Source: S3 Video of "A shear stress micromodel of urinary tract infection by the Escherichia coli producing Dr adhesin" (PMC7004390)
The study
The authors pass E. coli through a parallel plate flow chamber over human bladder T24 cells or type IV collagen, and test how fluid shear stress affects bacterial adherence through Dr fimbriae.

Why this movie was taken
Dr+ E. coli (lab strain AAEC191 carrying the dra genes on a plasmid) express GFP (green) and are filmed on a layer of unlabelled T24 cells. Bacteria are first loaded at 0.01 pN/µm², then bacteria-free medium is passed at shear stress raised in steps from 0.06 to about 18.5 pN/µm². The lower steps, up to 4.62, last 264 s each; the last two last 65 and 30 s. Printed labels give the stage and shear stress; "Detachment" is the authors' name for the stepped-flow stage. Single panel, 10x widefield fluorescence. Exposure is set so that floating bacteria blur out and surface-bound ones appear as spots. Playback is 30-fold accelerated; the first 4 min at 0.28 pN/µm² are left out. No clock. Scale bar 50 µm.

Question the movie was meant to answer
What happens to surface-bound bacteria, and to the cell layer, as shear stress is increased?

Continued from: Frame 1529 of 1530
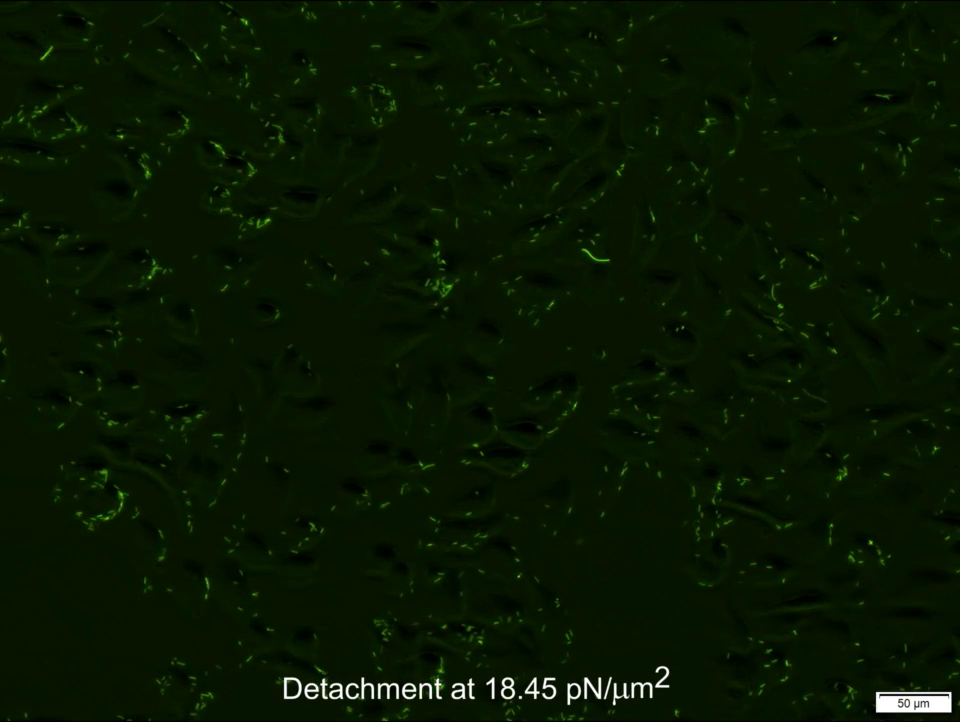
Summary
Dr-fimbriated *E. coli* are coupled to T24 cells, which are coupled to their substrate; flow tests both links. Times are approximate: each 264 s step spans about 245 frames, so about 1 s per frame. The last two steps use more frames than their stated durations predict at that rate, so I give those by frame.

During loading (frame 1), bacteria bound unevenly and coated some rounded hosts. From 0.28 to 1.15 pN/µm² (to frame 789), rods on flat cells mostly held, while rounded hosts crept downstream over minutes, settled, and recoiled within seconds at step changes, probably when flow paused. At 2.31, the stacked pair accelerated and tore off within about 50 s (frame 837), a rolling cell followed seconds later (by 847), and one filament slid about 36 µm (by 1029). During the step labelled 4.62 the hosts and that filament moved back upstream and came to rest (1033–1269), so the real load was probably well below the label. At 9.23, several hosts were lost within three frames (by 1289), the flat layer shifted, and more hosts went by 1425. At 18.45, flow stayed low for the first 20-odd frames; then a filament pivoted and flat-cell margins deformed further, yet most rods elsewhere remained (1529).

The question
Partly answered, though the qualitative pattern is clear. Most bacteria on flat T24 cells stay bound: by automated spot count, about 90% of those present early at 0.28 remain before 9.23 and about 70–75% at the end. The largest single loss, about a tenth, comes at the onset of 9.23. Fading or defocus could inflate the slower decline. The cell layer yields earlier: rounded cells lean and recoil (489–789), detach with their bacteria from 2.31 onward (837, 1029) and are lost in larger numbers at 9.23 (1289, 1425). Flat cells visibly deform from 9.23 (1289, 1529).

The step labelled 4.62 should not count as a test: in the paper's chloramphenicol movie (S4 Video) the layer is pushed forward at that step, as at its neighbours. The omitted minutes could hide early losses, and the two highest steps are brief. This movie has no Dr-negative or receptor-blocked control; in the companion controls (S2 Video), few bacteria settle on T24 cells without Dr or after anti-DAF, but those controls test accumulation, not detachment.

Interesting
1. Rounded hosts detach with their bacterial coats, which could act as mechanical shedding of infected cells. I am confident of the joint loss, but not that infection promotes it: a nearly bare cell was also lost, and in S11 Video a Dr-positive-coated cell rolls slowly while a cell in the Dr-negative run is removed quickly, so bacteria may even brake the loss. Test uninfected layers under the same steps, marking mitotic and dying cells, and collect the effluent.

2. Host cells recoil at step changes after minutes of creep, and recover slowly through the step labelled 4.62, suggesting viscoelastic anchorage. The movements are clear, but the drop in flow is inferred. Log flow, repeat the step, and compare cells with myosin or actin inhibited, with focal adhesions labelled.

3. A filament slides about 36 µm downstream past fixed rods, returns about 19 µm when the load seems to fall, and is lost at 9.23. A pulled host-membrane tether could explain this; serial rebinding explains the return less well. From 9.23, rods also gather into lines near flat-cell margins, probably as edges retract beneath them, and another filament pivots about one end, suggesting that contacts peel unevenly. Image labelled host membrane and CD55 at high magnification, and repeat on type IV collagen, which has no membrane to pull.

